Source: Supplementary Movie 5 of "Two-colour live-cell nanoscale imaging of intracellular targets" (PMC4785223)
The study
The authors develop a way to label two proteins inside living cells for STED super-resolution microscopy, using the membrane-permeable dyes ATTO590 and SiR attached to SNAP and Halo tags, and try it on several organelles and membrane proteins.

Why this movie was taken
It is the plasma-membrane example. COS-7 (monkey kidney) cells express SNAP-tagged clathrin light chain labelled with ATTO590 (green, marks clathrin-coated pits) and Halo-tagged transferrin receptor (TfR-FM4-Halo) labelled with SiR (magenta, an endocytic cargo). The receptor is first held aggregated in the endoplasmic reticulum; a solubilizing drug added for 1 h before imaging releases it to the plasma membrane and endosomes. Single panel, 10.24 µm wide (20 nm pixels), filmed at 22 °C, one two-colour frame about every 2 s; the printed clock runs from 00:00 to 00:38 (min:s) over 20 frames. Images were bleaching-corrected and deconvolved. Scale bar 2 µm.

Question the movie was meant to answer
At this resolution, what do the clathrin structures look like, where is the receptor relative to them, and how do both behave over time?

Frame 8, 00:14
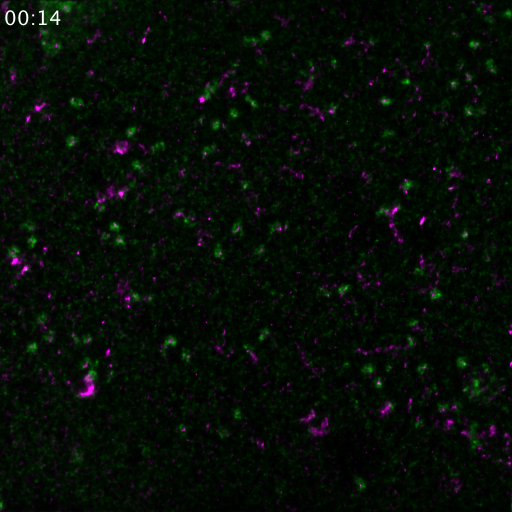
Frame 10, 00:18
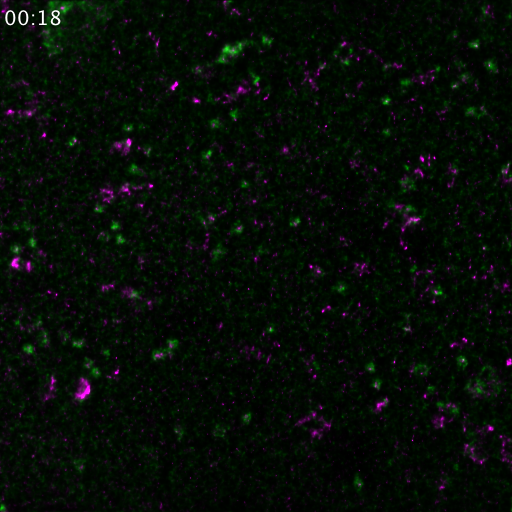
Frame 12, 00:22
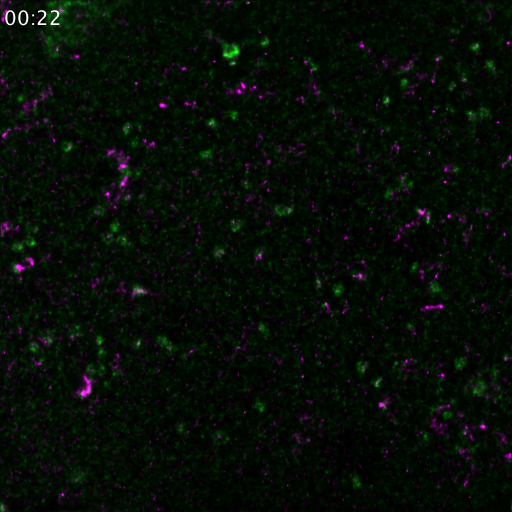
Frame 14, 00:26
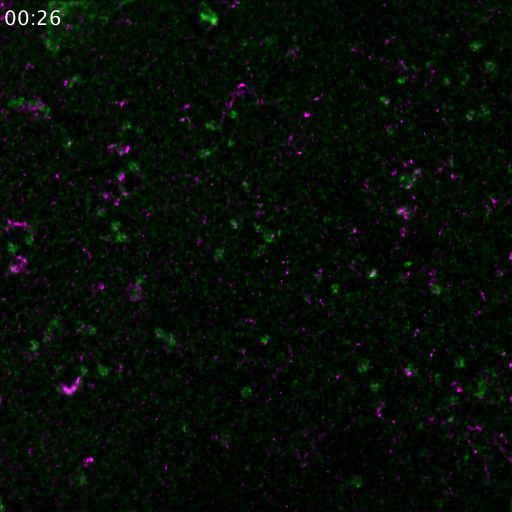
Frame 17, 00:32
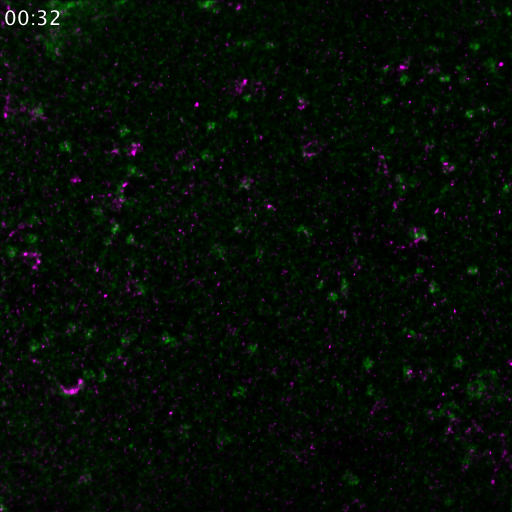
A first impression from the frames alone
Possible clathrin-coated buds on a moving receptor endosome. Seen: receptor and clathrin shift together in several steps from 00:16 to 00:24; another shared shift ends at 00:32. Clathrin then forms two nearby lobes, one with a receptor core at 00:36, and receptor trails away as a beaded strand at 00:38. Known: clathrin coats on recycling endosomes have been described. Inference: a pit-like coat enclosing cargo may form on an endosome, so a receptor-filled ring alone would not prove a plasma-membrane pit. The two episodes may involve different endosomes, and an endosome could have stopped over existing pits coming into focus.

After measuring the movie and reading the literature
Clathrin patches ride one moving receptor-carrying compartment
In a movie made to show clathrin pits at the cell surface, one roving compartment loaded with transferrin receptor appears to carry clathrin patches along with it, but whether pit-like buds form on it is not shown.

This rests on one body in one cell, and the most interesting part, pit-like buds on an endosome, is not shown. In frames 17-20, when two clathrin lobes are seen, clathrin and receptor sit close but their joint motion cannot be told from chance (p=0.21). The test that would settle it, AP-1 or Hrs against AP-2 with a surface label, cannot be run on these data.

What is seen is still clear enough. Right of centre, a receptor-rich body with a thin tail enters a patch almost empty of clathrin in frames 1-7. Clathrin appears on the body at frame 8. With each colour's peak found independently in a fixed window, the two stay 165 nm apart on average over frames 8-20, against 434 nm when frames are shuffled, and their steps correlate at 0.79. Separate stretches also hold: frames 8-13 (p=0.003) and 14-20 (p=0.002). The same test in 525 other windows gave none that matched on both measures, although two matched on separation and one on correlation. Individual steps do not always agree, and frames 14-15 are faint. The field is still. Receptor-only blobs of similar brightness show no green, so bleed-through is not the reason.

The tail, where it can be measured (7 of 13 frames), has green no higher than the empty flanks. At frame 16 the clathrin is a 502 nm arc, longer than at least 97% of clathrin objects. At frame 19 one lobe cups a receptor core, but the dip is slight and the outline open. The final strand is dim.

By inference, clathrin in frames 8-16 belongs to the moving compartment. It could be an AP-1-type coat on a recycling or outgoing carrier, or a flat Hrs-type coat on a sorting endosome; the receptor had been released from the ER for one hour, so direction is unknown. For the late lobes, an endosome resting over surface pits stays possible.

The paper does not mention it. Its Figure 3 shows the first frame, before the body arrives, and two other spots; Supplementary Figures 3 and 4 concern resolution and crosstalk. The nearest paper opened, PMC11567898, shows clathrin moving with ARF1 compartments that carry transferrin; another shows AP-1 dots on peripheral transferrin tubules. What is left is one further example, receptor and clathrin together in live STED, and a caution: in this movie, clathrin beside receptor is not by itself a surface pit.

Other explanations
1. Endosome stopping over surface pits coming into focus. Against, frames 8-16: patch empty of clathrin in frames 1-7, shared hops, still field. For, frames 17-20: clathrin stays nearly put and joint motion is not shown. About 10% for the early episode, 30% for the late lobes.

2. Flat Hrs/ESCRT-0 coat on a sorting endosome with a receptor tubule. For: clathrin on body, not tail, and a long arc. Against: two compact lobes at frames 18-19; receptor is not a typical ubiquitinated cargo (established knowledge). About 25%.

3. Secretory carrier on its way out. Receptor was released from the ER for 1 h; released receptor leaves the Golgi in ARF1/clathrin carriers. Cannot be separated from recycling here.

4. Crosstalk or drift. Against: receptor-only blobs without green, published crosstalk 0.4% and 1.0% in fixed cells, drift at most 1 px. Under 2%.

5. Chance. Single frames allow it; the joint test was matched in 0 of 525 other windows. Under 5%.

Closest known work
Nearest opened: PMC11567898 (Stockhammer 2024; passages; figures not viewed). Same: live STED, tag dyes, clathrin nanodomains moving with tubulo-vesicular ARF1 compartments, peripheral ones carrying transferrin. Differs: HeLa knock-ins, ARF1 as marker. Left as new: one example with receptor itself and clathrin in two-colour live STED in COS-7, in a dataset presented as surface pits; I did not find that pair in the passages read.

PMC10996651 (AP-1, JCB 2024; passages): live AP-1 puncta on peripheral transferrin tubules. Differs: AP-1, not clathrin; there tubules are decorated, here the tail is not.

PMC6062606 (Wenzel 2018; passages): ESCRT-0 recruits clathrin to endosomes in waves; degradative cargo.

PMC2120710 (Stoorvogel 1996, clathrin-coated vesicles budding from endosomes): title only; not openable.

Gyrating clathrin in rapid recycling (Zhao and Keen): memory only; searches 10, 14, 30 did not find it.

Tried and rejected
Other examples in this movie: 94 single-frame clathrin spots, 6 in this window; outside it receptor is barely higher than near stable pits (median 27 versus 24), so no general claim. Of 525 other windows, none matches both measures. Strips of candidates: a bright clathrin mass at the top, frames 10-12, moves without receptor, so mobile clathrin is not always with receptor; receptor bodies near x 200, y 134-167, have green at their edge for single frames and cannot be tracked. A closed ring at frame 19: not supported. Joint motion in frames 17-20: not supported. My earlier statements that correlation was strongest in frames 9-13, that shared steps were all 234 nm or more, and that late clathrin stayed within 10 px are withdrawn; the frame 12-13 step is 134 nm. Nearest-neighbour steps of all clathrin spots are an imperfect stationary control. One drift script failed.

